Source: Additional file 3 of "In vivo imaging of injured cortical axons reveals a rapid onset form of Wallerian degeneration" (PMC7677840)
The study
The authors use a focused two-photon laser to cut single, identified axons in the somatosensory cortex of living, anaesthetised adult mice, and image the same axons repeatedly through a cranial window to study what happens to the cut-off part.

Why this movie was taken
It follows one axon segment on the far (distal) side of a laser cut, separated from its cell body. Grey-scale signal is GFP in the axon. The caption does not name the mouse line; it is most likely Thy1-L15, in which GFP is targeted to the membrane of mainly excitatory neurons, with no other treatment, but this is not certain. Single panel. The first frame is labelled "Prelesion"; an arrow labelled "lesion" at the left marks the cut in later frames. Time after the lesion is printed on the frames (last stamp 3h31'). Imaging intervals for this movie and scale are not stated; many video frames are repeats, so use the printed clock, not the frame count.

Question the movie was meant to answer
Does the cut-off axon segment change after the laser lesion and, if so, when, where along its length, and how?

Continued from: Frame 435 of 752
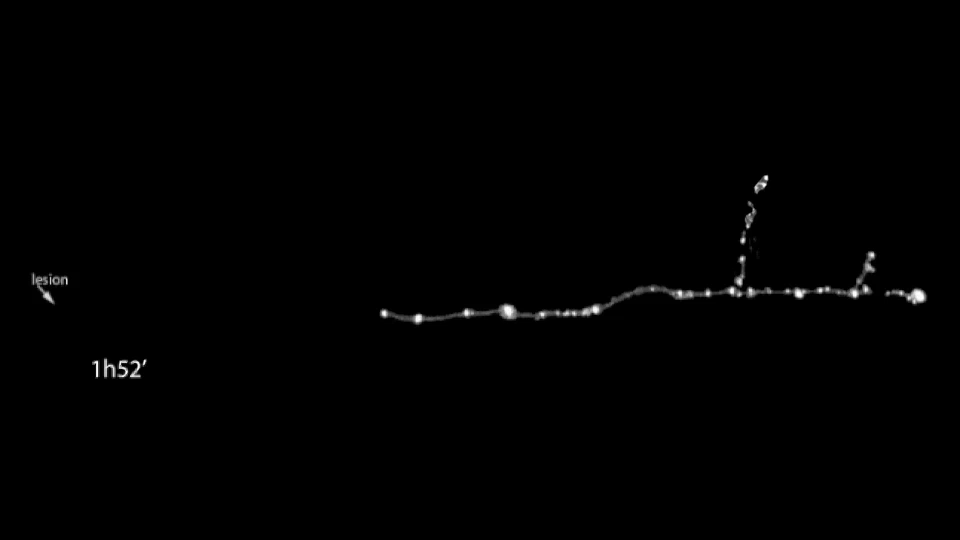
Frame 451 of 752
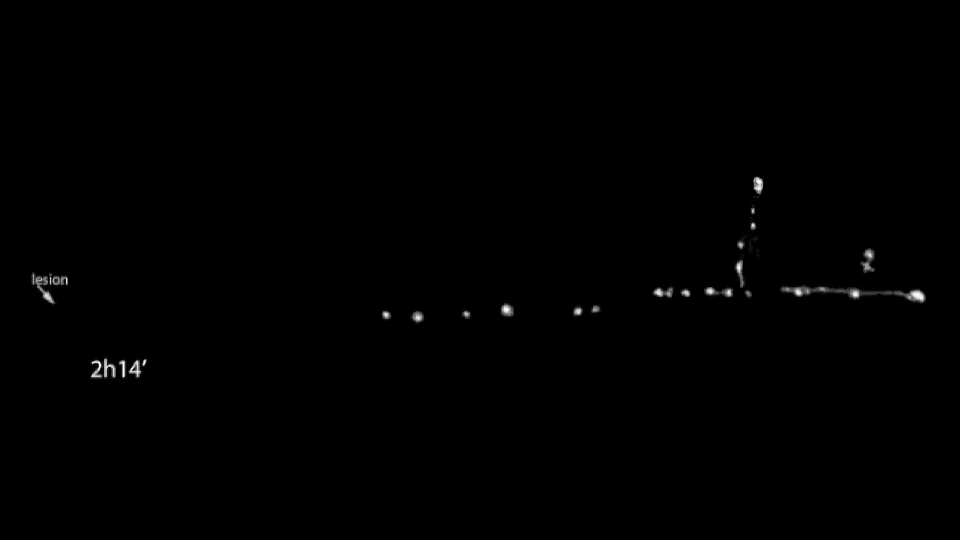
The surviving cut-off axon has now gone from local breaks to widespread fragmentation: within 22 minutes almost every visible shaft bridge disappeared between its wound-side end and just past the long branch, and about half of the axon's total signal went with it. The larger, well-spaced bouton-like swellings stayed in place as separate spheroids, perhaps anchored by synaptic adhesion. In the closely spaced row before the second hump, by contrast, only two remain visible. The survivors did not grow; all shrank, the largest to less than half, so the lost shaft membrane probably broke into vesicles too small to see, not drew back into them. Near-simultaneous failure over this length suggests a shared internal trigger, such as calcium or energy collapse, though 22 minutes could hide a fast wave.

The smooth second hump vanished, leaving no islands, as the first hump did; its earlier survival was only a delay.

Farther out, the short branch has lost its base, leaving its end isolated, while the long branch remains fragmented. The outermost shaft looks continuous to the far tip, as a dim, thin bridge crosses the gap seen at 1h52′, so the axon had probably not parted there. The tip's bulb is smaller.

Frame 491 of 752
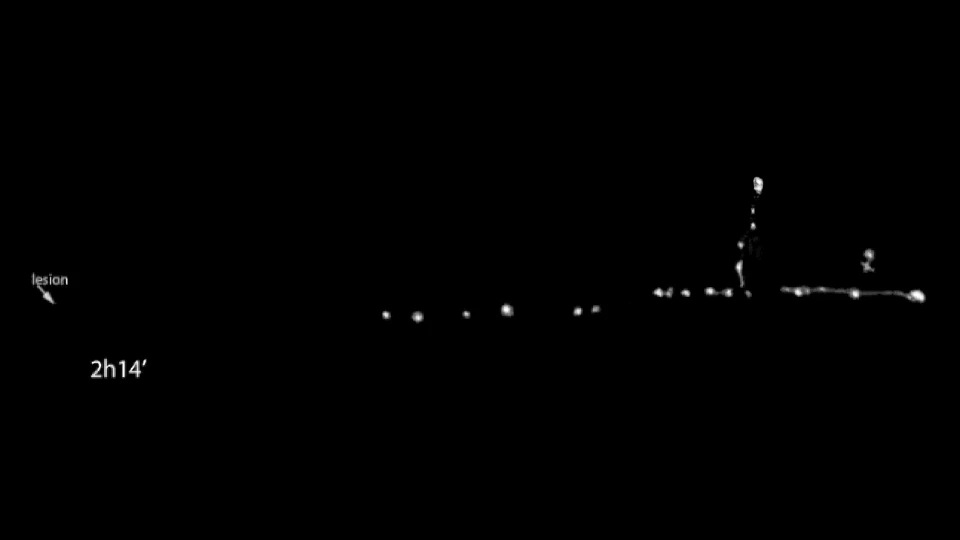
The cut-off axon shows no further change: the clock still reads 2h14′, and the separate spheroids, the broken long branch, the isolated end of the short branch and the outermost shaft all keep their form. These frames are probably one held image, so they do not show that fragmentation has paused.

Close up, the outermost shaft runs unbroken through its middle bouton-like swelling to the far tip. Its outer half is thin and much dimmer than the swelling, which fits the gap at 1h52′ having been a bridge below the visible level. It is fairly even and lacks the tight beading seen before breakage elsewhere, so its cytoskeleton is probably still holding it open. The short branch's remnant, by contrast, is a round swelling joined to a ragged, dimmer piece with small projections, perhaps its old spur and collapsed membrane. Having lost its base, it should disappear soon if it follows the earlier detached pieces, while the outer shaft will show whether the far tip escapes or merely fails later.

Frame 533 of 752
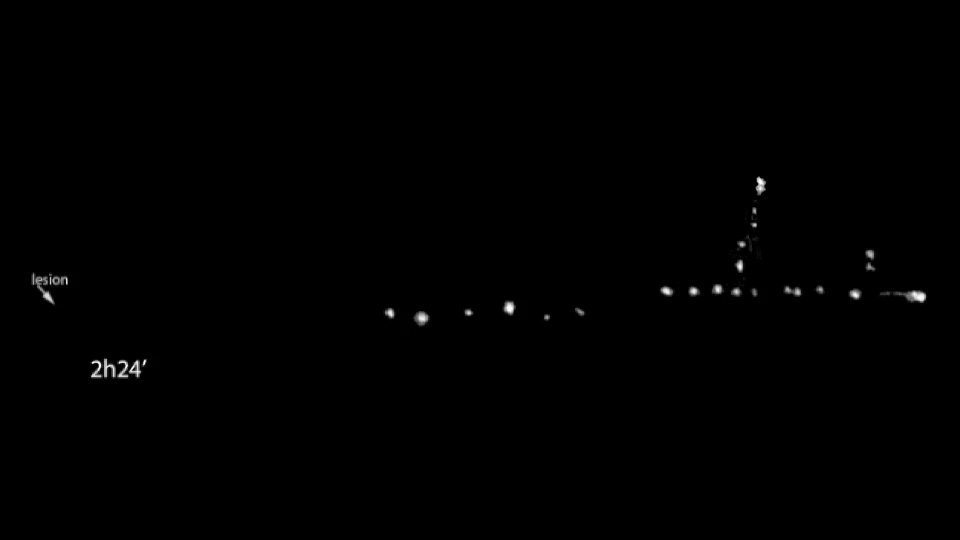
The cut-off axon's outer shaft is now failing too: within 10 minutes most of it broke into separate spheroids, leaving only a thin, tapering thread attached to the far tip. The spheroids sit where the shaft already had bouton-like swellings, so the bridges between them failed while the swellings held, as they did along the inner shaft. They gained little size, so most bridge membrane was probably shed as tiny vesicles. The even calibre I took as a sign of sound cytoskeleton gave only brief warning, or none. Because the surviving thread adjoins the tip, this last stretch may be failing outward, though 10 minutes hides the order.

The long branch lost its remaining basal link and its end bulb became lobed. The short branch's remnant shrank and split but did not vanish as I expected. Nearer the wound, most spheroids persist and one looks larger. Of the outermost pair, one is smaller and dimmer and the other is not visible. A small spheroid has reappeared where a swelling stood at 1h52′ but none was seen at 2h14′, so a piece missing from one image is not necessarily gone. Clearance of fragments still seems slower here than near the lesion.

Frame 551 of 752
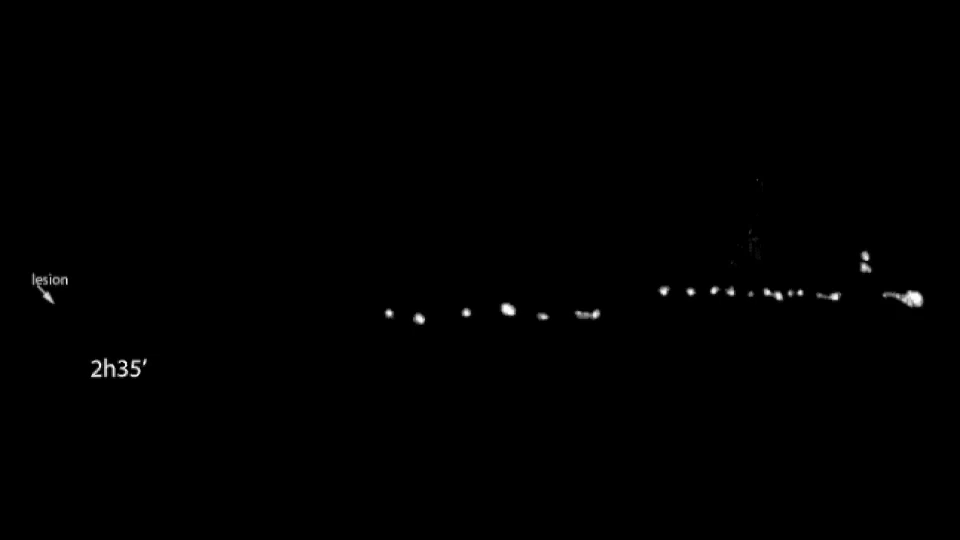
The cut-off axon has now lost almost its whole long branch: within 11 minutes its islands and bright, lobed end bulb disappeared. Simple dimming is unlikely, because most other pieces look brighter. The faint haze beside it is not a remnant, since the same patch has been there since before the cut. Broken by 1h52′, the branch probably dispersed into tiny vesicles or was engulfed by microglia, though neither is shown. The shaft spheroids at its base and the short branch's remnant persist, so clearance is selective.

Between the two branches, several shaft spheroids shifted toward the wound while keeping their spacing, though the short branch's remnant and the far tip barely moved. They may still be linked by threads too thin to detect and be pulled together, but misaligned image planes could mimic this. A short thread is now visible on the outermost of them, so some apparent gaps may be dim bridges. The far tip's signal has nearly doubled, more than that of the other pieces, probably from retained water or membrane.

Nearer the wound, the outermost pair is bright again and is now joined by a bridge, and the spheroid beside it is larger. Their earlier shrinkage and separation were therefore probably imaging-related, which means some bridges counted as broken were only out of view.

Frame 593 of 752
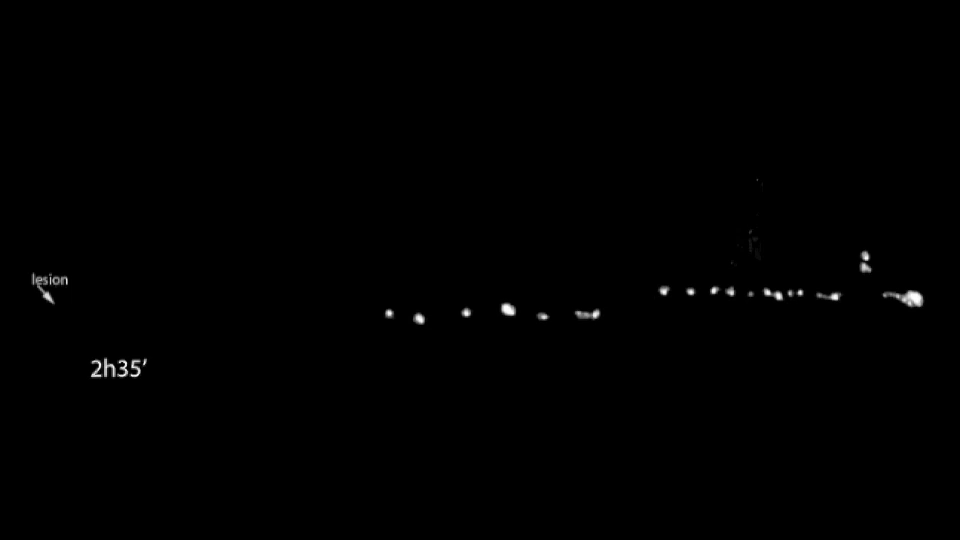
The cut-off axon shows no further change: the clock still reads 2h35′, and the shaft spheroids, the short branch's split remnant and the far tip with its thin thread all keep their form. These frames are probably one held image, so they do not show that fragmentation or clearance has paused.

Close up, the shaft at the base of the lost long branch is not equally broken. Most spheroids stand apart with no visible link, but one pair is still joined by a short bridge of membrane, and a small, dim spheroid sits in the gap beside it. The bridge has probably not yet failed, while the dim spheroid may be a leftover scrap of shaft or a bouton already losing membrane. If bridges fail before swellings here too, the pair should separate next and the dim spheroid should be among the first to disappear. Loss of bright and dim spheroids together would instead suggest collapse or engulfment of the whole stretch, regardless of fragment size.

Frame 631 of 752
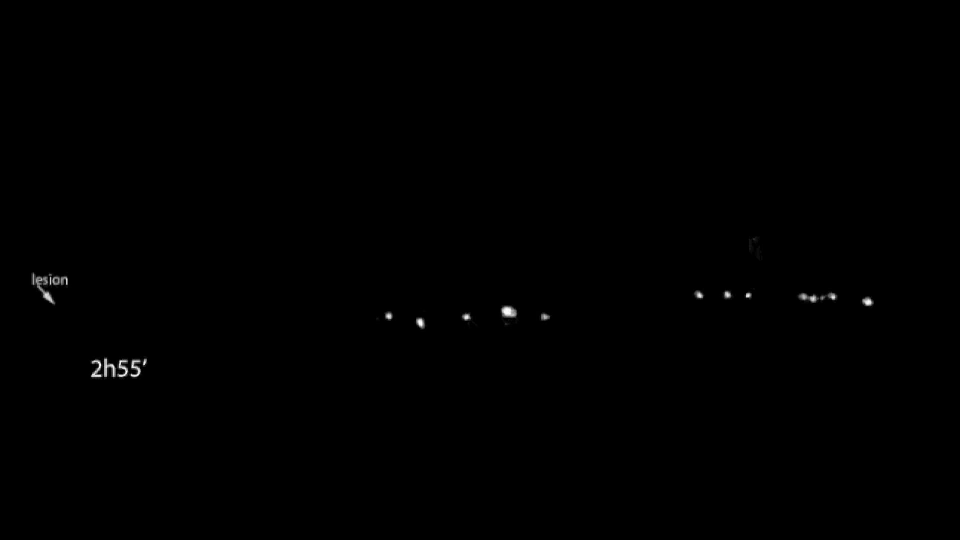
The cut-off axon is losing its far end: within 20 minutes the swollen tip, its thread and the short branch's split remnant disappeared, and total signal fell by more than half. The tip's late swelling was thus probably not a sign of survival; its membrane may have ruptured, dispersed or been engulfed. The outer row of spheroids shifted as a block away from the wound, and the same shift could have put the tip at or beyond the edge of the field, so its loss is less certain than the short branch's. The round spheroid now outermost is probably the shaft spheroid from the base of the short branch, because its spacing from its neighbours is unchanged.

Nearer the wound, the outermost pair is not visible, while five spheroids stay in place, all smaller. Older fragments therefore outlast newer ones, and clearance does not follow the order of breakage.

Because the inner spheroids did not move, the outward shift is probably a local misalignment of images or distortion of tissue, which weakens the idea that the outer spheroids had been pulled together. Matched by spacing, the bridged pair survives and is still linked, while the small dim spheroid beside it is missing. That tentatively supports the smallest pieces going first, but not the prediction that the pair would separate next.

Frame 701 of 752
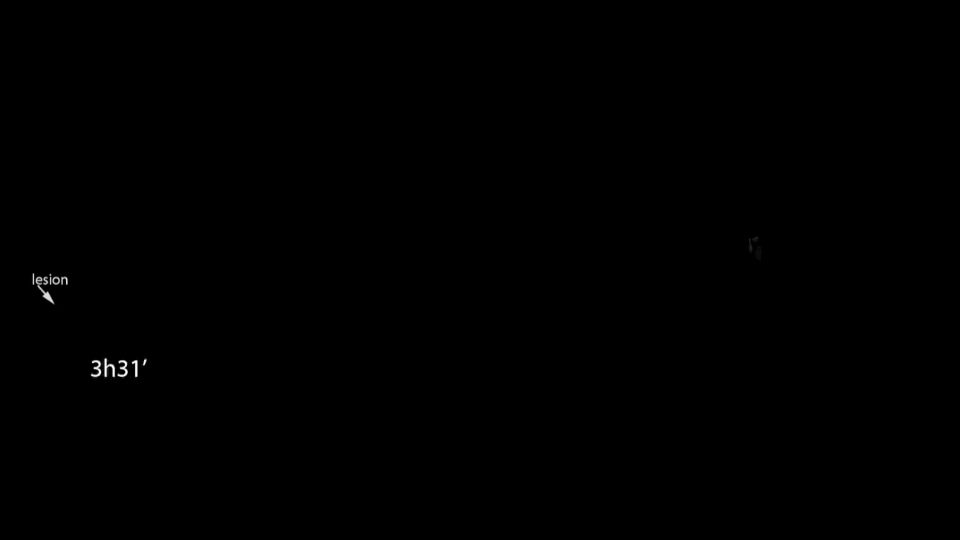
The cut-off axon has now disappeared entirely from view, ending about three and a half hours of beading, breakage and clearance. Loss was first selective: by 3h15′ the largest spheroid was gone from its place, while the three nearest the wound survived, shifted together with unchanged spacing, and the outer linked cluster persisted without moving. Separate misalignment or distortion of that inner stretch therefore fits better than a shift of the whole view. The spheroid beyond the three lies where one of the missing outermost pair would be after the same shift, so it is probably that one reappearing.

By 3h31′ every remnant had vanished, large or small, isolated or bridged. The inner spheroids had stood apart for at least an hour, so clearance probably lagged breakage, then finished within 16 minutes, by membrane dispersal, microglial uptake or both. Yet no neighbouring structure confirms that the tissue stayed in focus, so so abrupt an ending needs caution. The faint patch that remains was present before the cut and is not axon.

If the loss is real, breakage at about one hour is not exceptional for cortex: in aged mice, laser-cut cortical axons began Wallerian fragmentation at 1 to 3 hours and had at least half degenerated by 6 hours, though complete loss usually took about a day (PMC12613038). Complete loss by 3h31′ would be at the fast end of that range.

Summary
A cortical axon depends on supplies carried from its cell body, and the laser cut ended that supply. One minute later the damage was mostly local: a kink, a rounded knot that may be injured axon or a laser mark, and slight unevenness nearby. By 24 minutes the shaft was beaded well beyond the wound, and by 48 minutes it was visibly severed, with a bleb past the first hump. Between 48 and 57 minutes it broke at several places, and the detached pieces near the wound were gone by 1h31′. The long branch was broken by 1h52′. By 2h14′ most of the remaining shaft had become separate spheroids and about half of the remaining signal was lost; by 2h24′ the outer shaft had followed. The long branch was largely lost by 2h35′, the short branch's remnant and probably the far tip by 2h55′, and nothing was visible at 3h31′.

The shaft thus beaded, lost its bridges and was then cleared. Calcium entry, calpain, SARM1 and energy failure could drive this, and microglia or vesicle dispersal could remove the pieces, but the movie measures none of them.

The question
Yes, the cut-off segment changes, and the movie answers when, where and how fairly clearly at this sampling. Beading appears between 1 and 24 minutes (frame 135), fragmentation between 48 and 57 minutes (frame 235), widespread breakage by 2h14′ (frame 451) and disappearance by 3h31′ (frame 701). Breakage began near the wound and the far tip outlasted the near shaft, but the order was patchy: the long branch broke while shaft nearer the wound held, and inner spheroids outlasted the tip's last appearance.

Some details flickered. The branches seemed to part and rejoin between 57 minutes and 1h31′, a few spheroids and one bridge vanished and came back after 2h14′, and whole groups of spheroids shifted with their spacing kept. A piece missing from a single image is therefore weak evidence of loss.

Cause is answered only partly. The timing does not settle it: in aged mouse cortex, laser-cut axons also began Wallerian fragmentation at 1 to 3 hours (PMC12613038). This is one axon with no uncut neighbour as a control, so laser damage beyond the cut and focus loss at the end remain possible.

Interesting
First, most bridges between swellings were lost from view before the larger, well-spaced swellings, which stayed in place as spheroids; in the crowded row before the second hump most swellings went too. Boutons may be held by synaptic adhesion or a sturdier cytoskeleton. I am fairly confident of the overall pattern but not of single gaps, since dim bridges can go undetected, nor of the cause; co-labelling synaptophysin and spectrin, and following their loss, would test it.

Second, detached pieces near the wound vanished within tens of minutes, whereas inner spheroids stood apart for an hour or more. Microglia drawn to the wound could clear those pieces faster, or the pieces may differ in size or composition. I am moderately sure of the difference; imaging labelled microglia, with and without depletion, would test the cause.

Third, intact shaft persisted from 1h31′ to 1h52′, then broke along most of its length by 2h14′. This could be a shared collapse of calcium or energy, or a fast wave. In cultured sensory axons SARM1 activity leads to ATP loss first and calcium entry later (PMC8612704). My confidence that this applies here is low, because 22 minutes hides the order. Imaging calcium and ATP sensors every minute, in wild-type and SARM1-deficient axons, would separate these.

